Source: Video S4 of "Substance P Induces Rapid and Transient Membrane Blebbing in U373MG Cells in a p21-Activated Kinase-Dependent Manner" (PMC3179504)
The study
The authors add substance P (SP), a neuropeptide that activates the neurokinin 1 receptor (NK1R), to two cultured human cell lines and study cell shape and the signalling behind it. U373MG astrocytoma cells make NK1R naturally; HEK293-NK1R cells carry an introduced NK1R.

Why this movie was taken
It tests two inhibitors in both lines. Top row U373MG, bottom row HEK293-NK1R (labelled HEK293). Left: SP alone; middle: colchicine, which prevents microtubule assembly (2 µM in the text describing this video), then SP; right: IPA3, an inhibitor of p21-activated kinase (PAK; 20 µM in related experiments), then SP. Inhibitors were given beforehand. Live transmitted light, described as phase contrast; no fluorescent marker. The bottom-left text reads "No SP" at first, then "SP (100 nM)" with a clock, 04:39 in the last frame (probably min:s). The caption gives both 10 and 100 nM SP. Frame interval and scale are not given.

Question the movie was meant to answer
Does the shape of each cell type change after SP, and does pretreatment with colchicine or IPA3 make any difference?

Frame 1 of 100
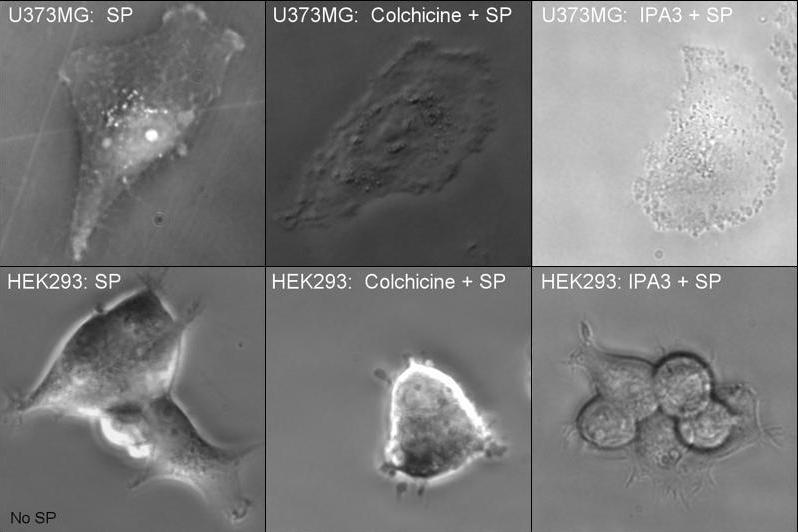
Before SP arrives, these cells hold their shape through a balance between substrate adhesion, protrusive actin, and an actomyosin cortex that squeezes the cytoplasm. From other work, NK1R couples to Gq and can also engage Rho/ROCK signalling, which raises myosin contractility; ROCK inhibition blocks SP-induced blebbing in HEK293-NK1R cells (PMC3443220). If the cortex tears or detaches from the membrane, cytoplasmic pressure pushes out blebs. The experiment asks whether SP triggers such a shape change, and whether it needs microtubules (blocked by colchicine) or PAK, a Rac/Cdc42 effector that regulates actin and myosin (blocked by IPA3).

No SP is present yet. The untreated U373MG cell is well spread, with a tapering tail, ruffle-like corners and granules gathered near its centre. Its colchicine-treated counterpart is also flat and extended, so it has stayed spread despite the drug. The IPA3-treated cell is spread too, but small round bodies, perhaps blebs or vesicles, already line its margin.

The untreated HEK293-NK1R cells are polygonal and anchored by pointed tips, with a small rounded bulge where they meet. Under colchicine, the HEK cells form one compact mass, probably thicker given its strong halo and perhaps more than one cell; short knobs, possibly blebs, already stick out from it. In the IPA3 cluster, three cells are already round among spread neighbours bearing fine spikes. These starting differences cannot be credited to SP, nor, without pre-drug frames, firmly to the inhibitors.

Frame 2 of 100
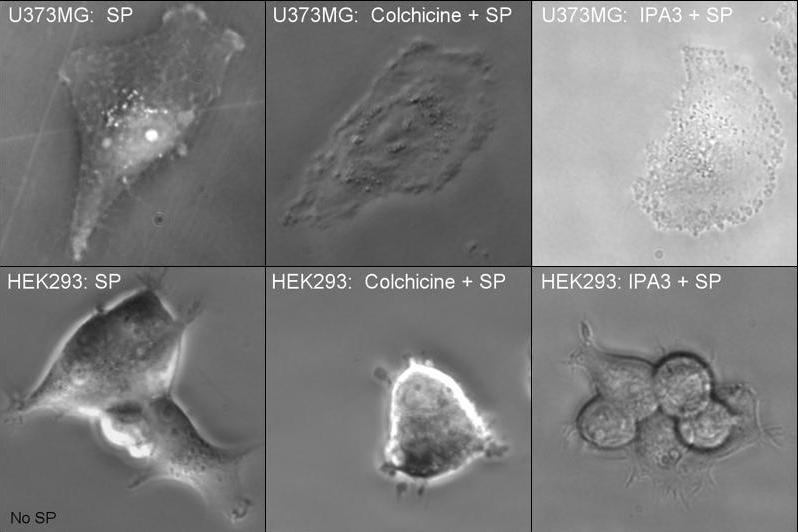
The cells that can be judged keep their resting shape, still without SP, so adhesion and cortical tension remain roughly in balance over this short interval. The untreated HEK293-NK1R pair stays anchored at the same pointed tips. Shading inside the upper HEK cell shifts slightly, perhaps from small movements of organelles or of the cell's upper surface, but its outline does not contract. The compact colchicine-treated HEK mass keeps its outline too, although one stalked knob on its margin looks slightly fuller, so weak blebbing may precede SP there.

The colchicine-treated U373MG cell remains spread with its granules around the centre; its apparent change is mainly an illumination shift, not a cell response. The bodies along the IPA3-treated U373MG margin neither multiply nor visibly swell and retract, which gives no support for active blebbing, though two frames cannot exclude slow blebs.

The untreated U373MG cell and the IPA3-treated HEK cluster are shown as repeated still images here, so their stability is not tested; the three round HEK cells are simply the same picture.

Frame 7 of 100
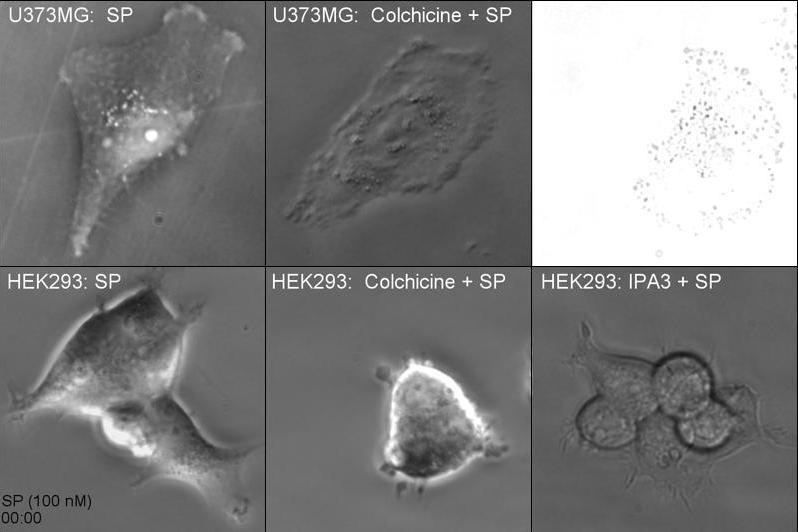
SP reaches the cells at about this moment (clock 00:00), and no group has clearly changed shape, so the cells still show roughly their resting balance of adhesion and cortical tension. Any signalling would only be starting: in other work, SP binding leads through Gq to phospholipase C and a calcium rise within seconds, and Rho/ROCK can then raise myosin activity. None of these steps is visible in transmitted light, and the cortex needs extra time to build force.

The untreated U373MG cell's tail tip already sits slightly closer to the body. Its pre-SP view was one repeated still, so when this small pull began is unknown. The HEK293-NK1R pair keeps its anchored tips and the bulge between the cells. The colchicine-treated U373MG cell stays spread, though small ridges at its tail tip change form, and the HEK mass under colchicine carries a knob that became fuller before SP; both therefore have some basal edge activity. The spread and round HEK cells under IPA3 hold their outlines. The IPA3-treated U373MG cell has not dissolved: its panel is overexposed, yet its granules and marginal bodies keep their positions. Its thin edge cannot be judged here. These states are the baseline for any SP response.

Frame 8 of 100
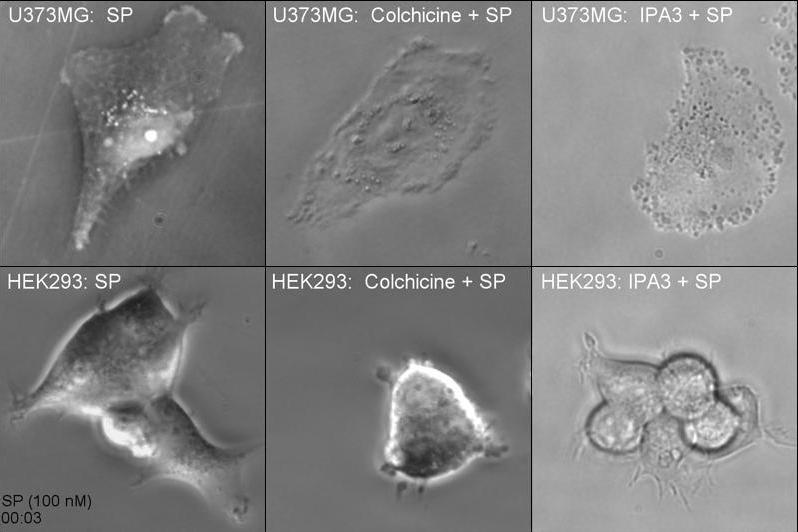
Three seconds into SP, two groups appear to be pulling inward, although no cell is clearly blebbing yet. Gq-driven calcium release can begin this early in other systems, whereas Rho/ROCK must still phosphorylate myosin and build cortical force before a cell's outline changes much.

The untreated U373MG cell's tail tip has drawn in again, by about a tenth of the tail's length since before SP, so retraction has probably started. In the IPA3-treated HEK cluster, the cells and spiky process on one side move toward the rest while the opposite side and a fixed particle on the dish stay put. This is real movement of the cells rather than stage drift and fits early tightening, but brightness and focus changed too, so a recording break or disturbance during SP addition may explain its size.

The untreated HEK293-NK1R pair and both groups given colchicine keep their outlines. With exposure restored, the IPA3-treated U373MG cell has a continuous, spread margin, and its round bodies were there before SP, so SP did not cause them.

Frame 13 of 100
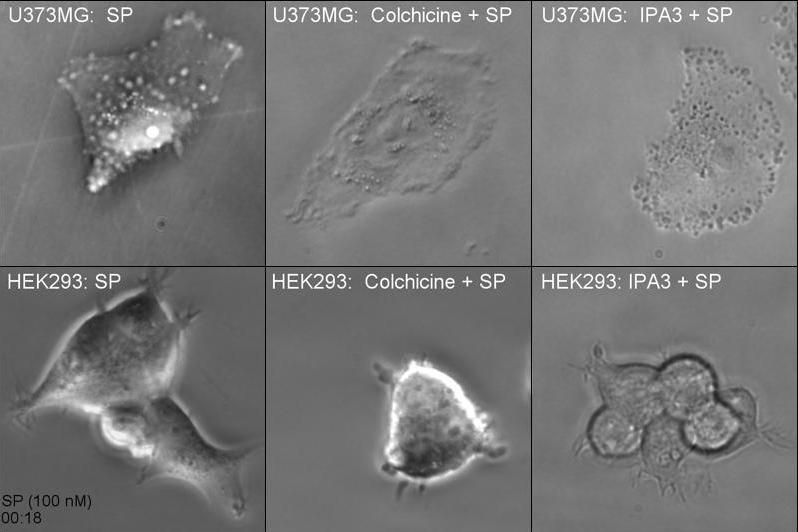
The untreated U373MG cell is contracting and probably blebbing within seconds of SP. Its tail draws steadily toward the body, fastest from 3 to 9 s and slowing by 18 s, when most of the tail has gone, while its broad front corners move far less. From about 9 s, round bodies appear over its formerly smooth upper surface and enlarge, as expected if rising cortical tension drives cytoplasm out where membrane detaches from the cortex. Swelling vesicles are an alternative, but the simultaneous retraction favours contraction. This speed fits Gq/calcium or Rho/ROCK activation of myosin, neither visible here.

The IPA3 HEK cluster keeps tightening: its spiky process draws in a little at every step and has come closer by about a third of a round cell's diameter by 18 s, and a fibre on the opposite side begins to follow from about 12 s. This steady pull supports early contraction over a single disturbance. The compact HEK mass under colchicine keeps its body, but its stalked knob lengthens into two lobes and a small lobe rises at a corner by 15–18 s, perhaps the first SP blebs. The untreated HEK293-NK1R pair stays spread.

The U373MG cells given colchicine or IPA3 keep their overall margins and granules, with only small reshaping at the colchicine cell's tail tip, as before SP. One cell each could simply be slower.

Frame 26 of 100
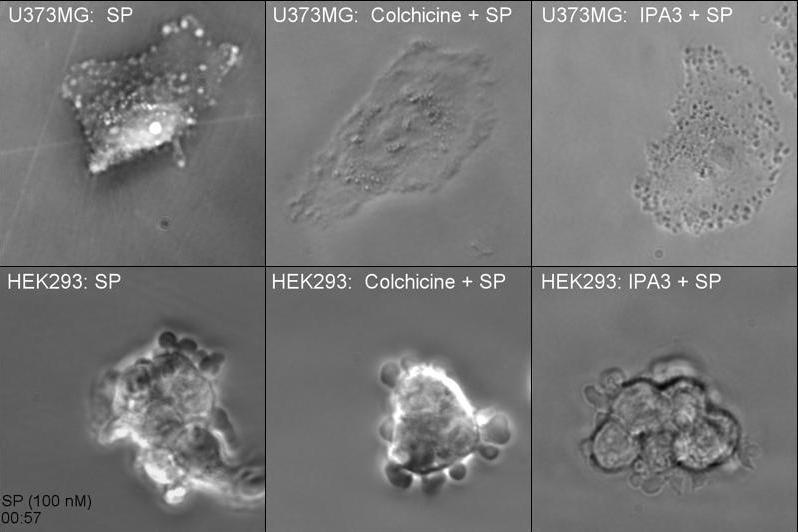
The HEK293-NK1R cells have now answered SP in all three conditions, with blebs that fit myosin-driven cortical pressure pushing membrane off its cortex. The untreated pair is still largely spread at 24 s, when a small bleb stands on the bulge between the cells; its anchors begin to pull in by 27 s, and by 30 s the larger cell has lost them and rounded up. A recording gap could exaggerate that suddenness. Its blebs then enlarge more gradually.

Under colchicine, blebs grow around the margin from about 21–24 s while the already compact body barely changes. In the IPA3 cluster, the inward pull continues, a bleb rises from about 27 s and is plain by 33 s, then others replace the spiky edges as the cells draw together. Blebbing in HEK cells therefore persists despite either inhibitor, though the movie cannot show how fully microtubules or PAK were blocked.

The untreated U373MG cell pulls its tail in to a short corner, leaving a thin process nearby, perhaps a retraction fibre, while its front corners largely hold. Its inhibitor-treated counterparts stay spread, but their edges are not inert: ridges at the colchicine cell's tail tip reshape, as they did before SP, and the IPA3 cell's marginal bodies rearrange slowly. With one cell each, drug block and poor responsiveness cannot be separated.

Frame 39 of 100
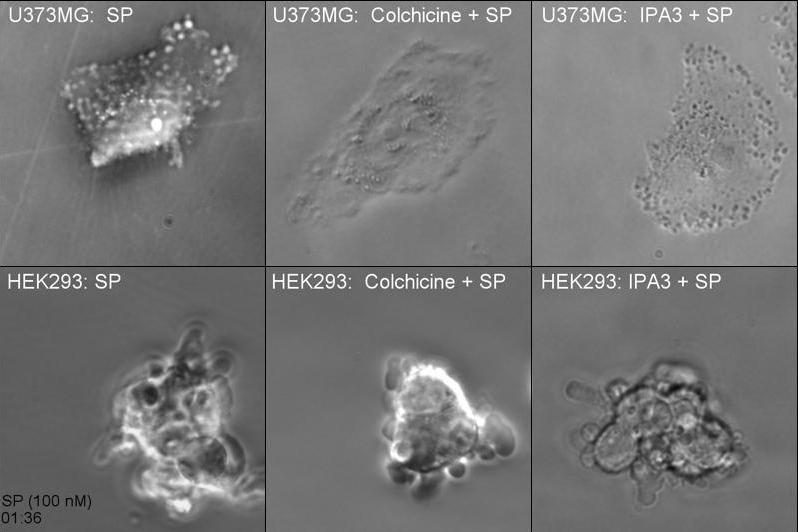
The HEK293-NK1R cells have moved from starting blebs to sustaining and reshaping them, which suggests cortical pressure stays high. In the untreated pair, the round blebs at the far end crowd into one tapering protrusion by about 1:18, which lengthens through 1:36; they may have merged or merely overlap. A side bleb becomes a long, curved lobe, and another swells over the cell body. Under IPA3, one bleb extends steadily into a finger, and another lengthens at the opposite margin. Such shapes could arise if new actin cortex stiffens a bleb's sides while its tip remains weak, though actin is not visible here. The colchicine-treated HEK cells also enlarge several blebs while their body stays compact, so remodelling continues despite either drug.

The untreated U373MG cell contracts little further: its front corners hold, their round bodies enlarge, and the process beside its shortened tail becomes beaded. Its drug-treated counterparts still do not contract, so slowness alone is becoming a weaker explanation. Their edges do change locally: a shoulder in the IPA3 cell's margin smooths into an arc by 1:36 as its marginal bodies shift, and the colchicine cell's tail tip keeps reshaping its small ridges.

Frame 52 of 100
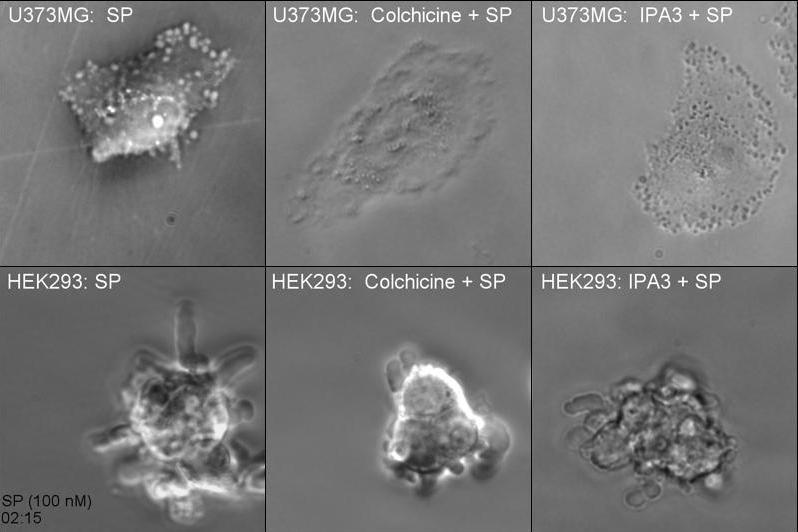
The HEK293-NK1R cells are turning round blebs into long, finger-like ones, which suggests that pressure still drives cytoplasm outward while the blebs' sides resist widening. In the untreated pair, the tapering protrusion straightens into a cylinder of nearly even width, lengthening faster before about 1:54 than afterwards. A second finger grows beside it, and from about 2:03 a fresh bleb swells on the flank as the body becomes rounder. The even width supports the stiff-sided bleb idea, probably through a rebuilt actin cortex, though a narrow neck at the base could also shape it.

The colchicine-treated HEK cells now bear one elongated bleb at one end, with a new one rising beside it from about 2:12, while some opposite blebs shrink, so this remodelling is not simply expansion. Under IPA3, one finger bends and neighbouring lobes enlarge. Neither drug, as applied, abolishes elongation.

The untreated U373MG cell has largely stopped retracting: its corners hold and its marginal bodies persist. Its inhibitor-treated counterparts still do not contract, but each makes a small local change. Under IPA3, a new round body appears at the margin between 1:36 and 1:45 and persists; under colchicine, the tail tip carries a rounded, blister-like outline from about 1:45. Both could be minor blebs, and neither can be tied firmly to SP.

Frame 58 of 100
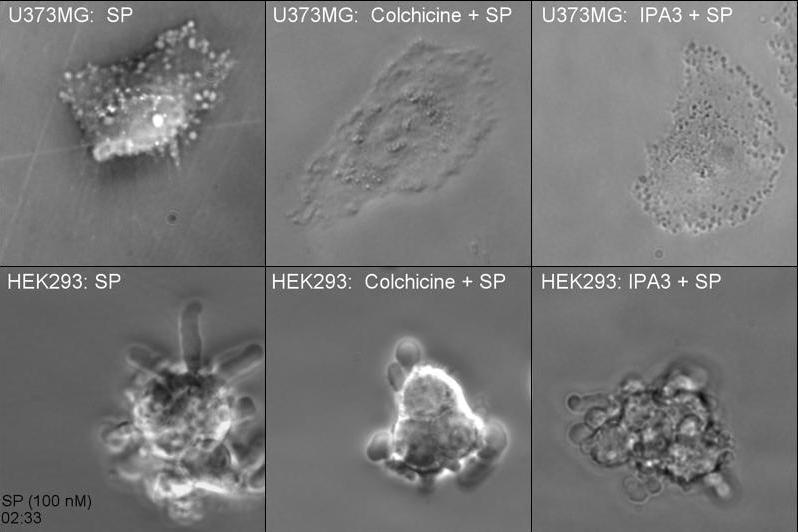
The HEK293-NK1R cells are now turning over their blebs, with some swelling while others shrink, which suggests that pressure and cortical resistance vary from place to place. In the untreated pair, the longest finger has stopped lengthening and only bends at its tip, so its walls or pressure supply may now limit it. Nearby fingers remain extended, while a side lobe shortens and rounds, perhaps as a rebuilt actomyosin cortex draws it back.

Under colchicine, the HEK cells inflate a flank bleb from about 2:18, quickly at first and then more slowly, and the new end bleb swells into a round head as its elongated neighbour narrows. Under IPA3, a finger narrows behind a rounded tip, as if cortex were squeezing its shaft, while a lobe extends at the opposite margin. Local bleb growth and reshaping therefore continue despite either drug as applied.

The untreated U373MG cell stays contracted, its margin between the front corners perhaps bowing slightly inward. Its drug-treated counterparts stay spread. Under colchicine, the blister-like outline at the tail tip gives way to a ridge; sharper texture elsewhere in that cell probably reflects focus.

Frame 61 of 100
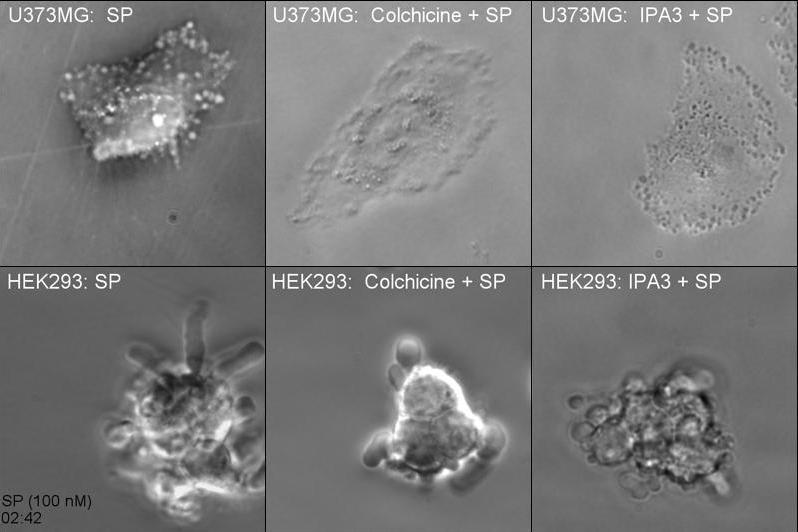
The HEK293-NK1R cells continue to remodel individual blebs rather than add a new wave of them, consistent with a standing balance between cortical pressure and local reinforcement. The clearest case is under IPA3: the finger that had narrowed behind its rounded tip loses its visible shaft over 9 s, leaving the tip as a small round body that moves slightly toward the cluster. This fits continued squeezing of the shaft, but a tether too thin to see, or one out of focus, cannot be told from true pinching-off. In other work, these cells' SP-induced protrusions stay attached unless sheared (PMC3443220), which favours a tether.

Under colchicine, one flank bleb lengthens outward, while the rounded end bleb keeps its size, so local outflow continues despite the drug. In the untreated pair, the longest finger leans and bends without clear lengthening, which supports a stalled, flexible tube.

The untreated U373MG cell stays contracted. Its drug-treated counterparts remain spread; the colchicine-treated cell's altered relief mostly follows illumination or focus, and its granules hold their places.

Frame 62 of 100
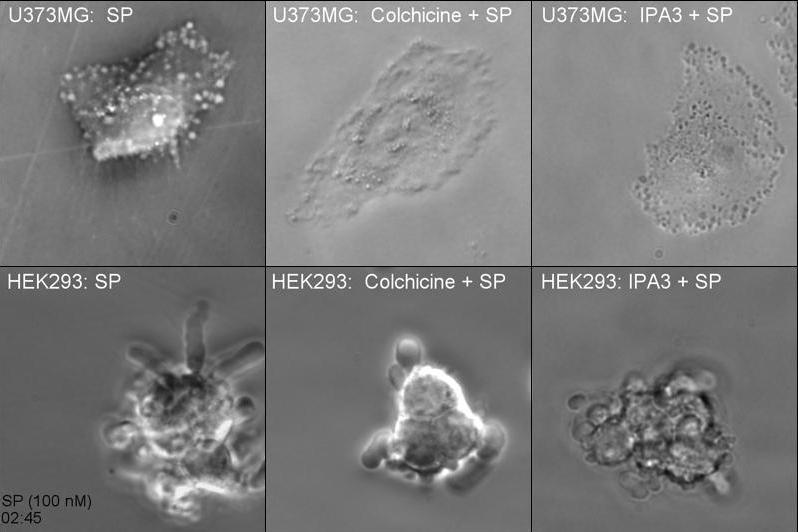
The cells barely change over these 3 s, so the blebs already formed are holding close to a local balance between cytoplasmic pressure and the resistance of membrane and cortex. Under IPA3, the small round body left when the finger's shaft disappeared stays beside the HEK293-NK1R cluster and does not drift off. That slightly favours a thin tether or attachment to the dish, although 3 s is too short to rule out pinching-off. The untreated pair keeps its long finger at about the same length, and the colchicine-treated HEK cells keep their rounded end bleb. Their lengthening flank bleb may edge outward, but by too little to count as new growth.

The colchicine-treated U373MG cell shows slightly different surface relief, yet its granules and outline hold their places, so this is more likely a focus or illumination shift than a delayed contraction. The untreated U373MG cell stays contracted, and its IPA3-treated counterpart stays spread.

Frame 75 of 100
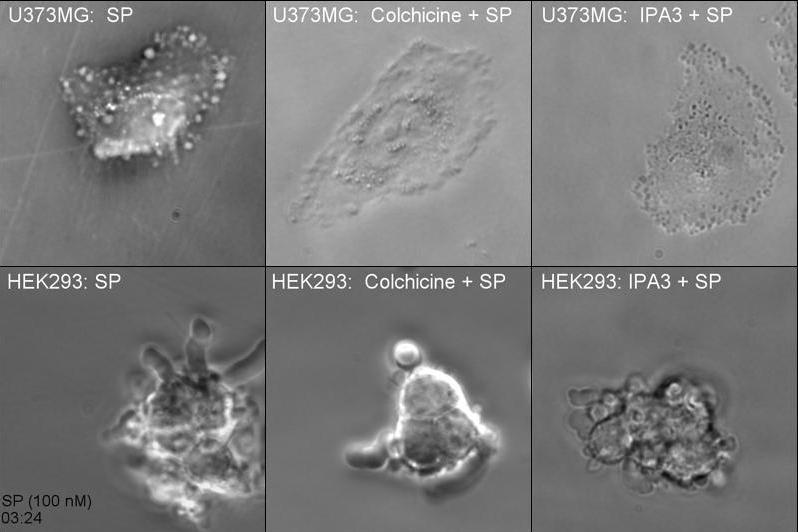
The untreated HEK293-NK1R cells now pull back some of their protrusions, which suggests that contractile cortex has formed inside blebs that pressure first inflated. The longest finger roughly keeps its length until about 2:57, is clearly shorter by 3:06, and then narrows behind a rounding tip, as the IPA3 finger did earlier. A side bleb shrinks over the same period while neighbouring fingers persist, so each bleb appears to be controlled locally rather than by a general fall in pressure.

Under colchicine, one flank bleb lengthens outward as the opposite one shrinks and a finger beside it lengthens; the end bleb becomes rounder, perhaps on a narrow neck, as its elongated neighbour disappears. Under IPA3, the small round body beside the cluster itself swells step by step into an elongated lobe. Refilling of this kind suggests it was still connected to the cells, which weakens pinching-off.

The untreated U373MG cell's margin bows further inward between its held corners, with larger, fewer round bodies, so contraction had not fully stopped. Its drug-treated counterparts still stay spread. The IPA3 evidence ends within this interval: the HEK panel holds one image from 3:15 and the U373MG panel from 3:21.

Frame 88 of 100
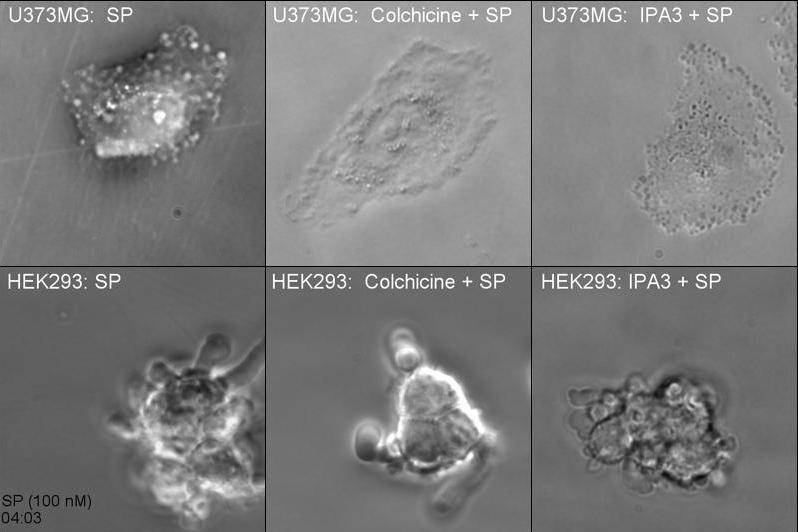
The HEK293-NK1R cells still redistribute cytoplasm between blebs, which suggests local cortical squeezing drives fluid toward weaker membrane while pressure persists. In the untreated pair, the shortened finger buds a second lobe from its tip by 3:30. The two lobes join into one broad head by about 3:57 as the shaft thins, as if contractile cortex in the shaft were feeding an unreinforced tip. A neighbouring finger shortens to a round knob, while another stays long.

Under colchicine, a flank bleb swells at its tip, a long finger extends from the opposite side, and from about 3:45 a lobe emerges beyond the rounded end bleb. Bleb renewal therefore continues despite the drug.

Both IPA3 panels show one repeated image throughout this interval, so their unchanged look cannot count as blebbing having stopped. The untreated U373MG cell stays contracted, with less conspicuous round bodies, possibly from shrinkage or defocus. Its colchicine-treated counterpart remains spread, with no contraction.

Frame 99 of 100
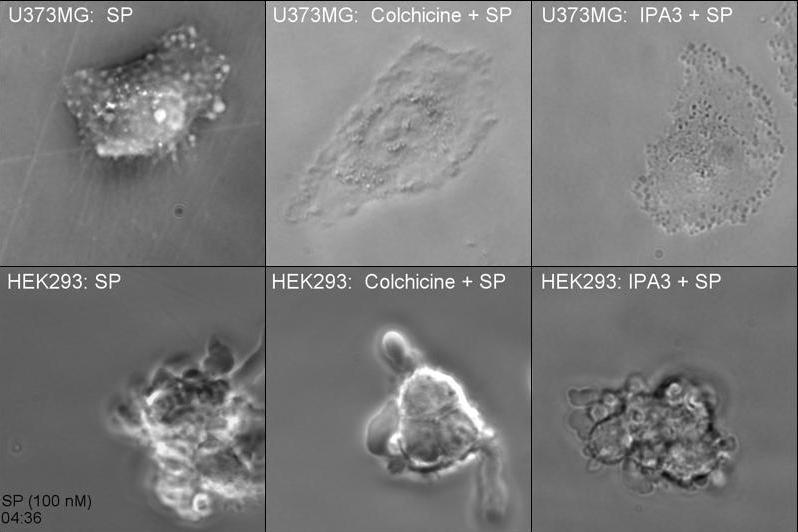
The HEK293-NK1R cells are still moving cytoplasm between blebs more than four minutes into SP, which suggests that cortical contraction remains active. Under colchicine, the end bleb's rounded base shrinks while the lobe beyond it fills and becomes the new head by 4:36, as if the base were being squeezed into its tip. The flank bleb loses its narrow neck and settles broadly against the body, mostly by about 4:18, perhaps because the neck widened or its membrane detached further. The opposite finger swings and narrows. Borders that meet in a Y across this compact body suggest three adjoining cells, so its blebs need not belong to one cell.

The untreated HEK pair keeps its broad-headed protrusion, slightly smaller, as blebs shift elsewhere. The untreated U373MG cell stays contracted, its margin bowing a little further inward and one flank bleb enlarging; fine fibres at its rear may be retraction fibres. Its colchicine-treated counterpart still shows no contraction, consistent with a cell-type difference in microtubule dependence, though one cell cannot establish it. Both IPA3 panels remain frozen and add no evidence.

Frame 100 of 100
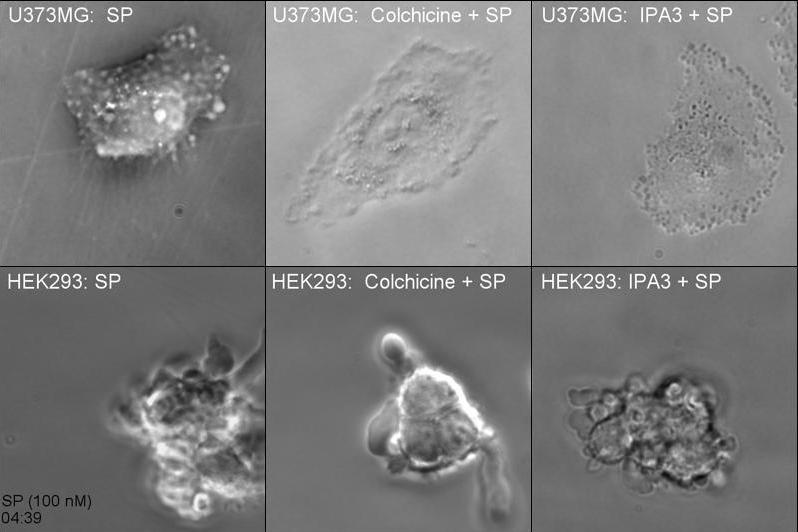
The HEK293-NK1R cells hold their shapes over these last 3 s, so their SP response ends the movie as a sustained state rather than a recovery. The colchicine-treated cells keep the filled head and the broad flank bleb. Their opposite finger sways slightly without clearly lengthening, as a flexible, fluid-filled tube might. The untreated HEK cells stay rounded and blebbed. The untreated U373MG panel repeats its previous image, so it adds nothing new, though that cell was still contracted at 4:36.

The colchicine-treated U373MG cell changes only in shading: its granules and margin keep their places, so it shows no contraction to the end. The IPA3 panels remain frozen, so their last informative views came earlier.

Overall, HEK cells blebbed despite either drug, whereas only the untreated U373MG cell contracted and blebbed broadly. PAK may matter more in U373MG cells, where SP raises PAK phosphorylation in other work but not in HEK293-NK1R cells (PMC3443220). A need for microtubules is harder to explain as simple loss of force, since microtubule disassembly can raise Rho/ROCK activity and blebbing in endothelial cells (PMC7339229). Drug effectiveness and cell-to-cell variation remain untested here.

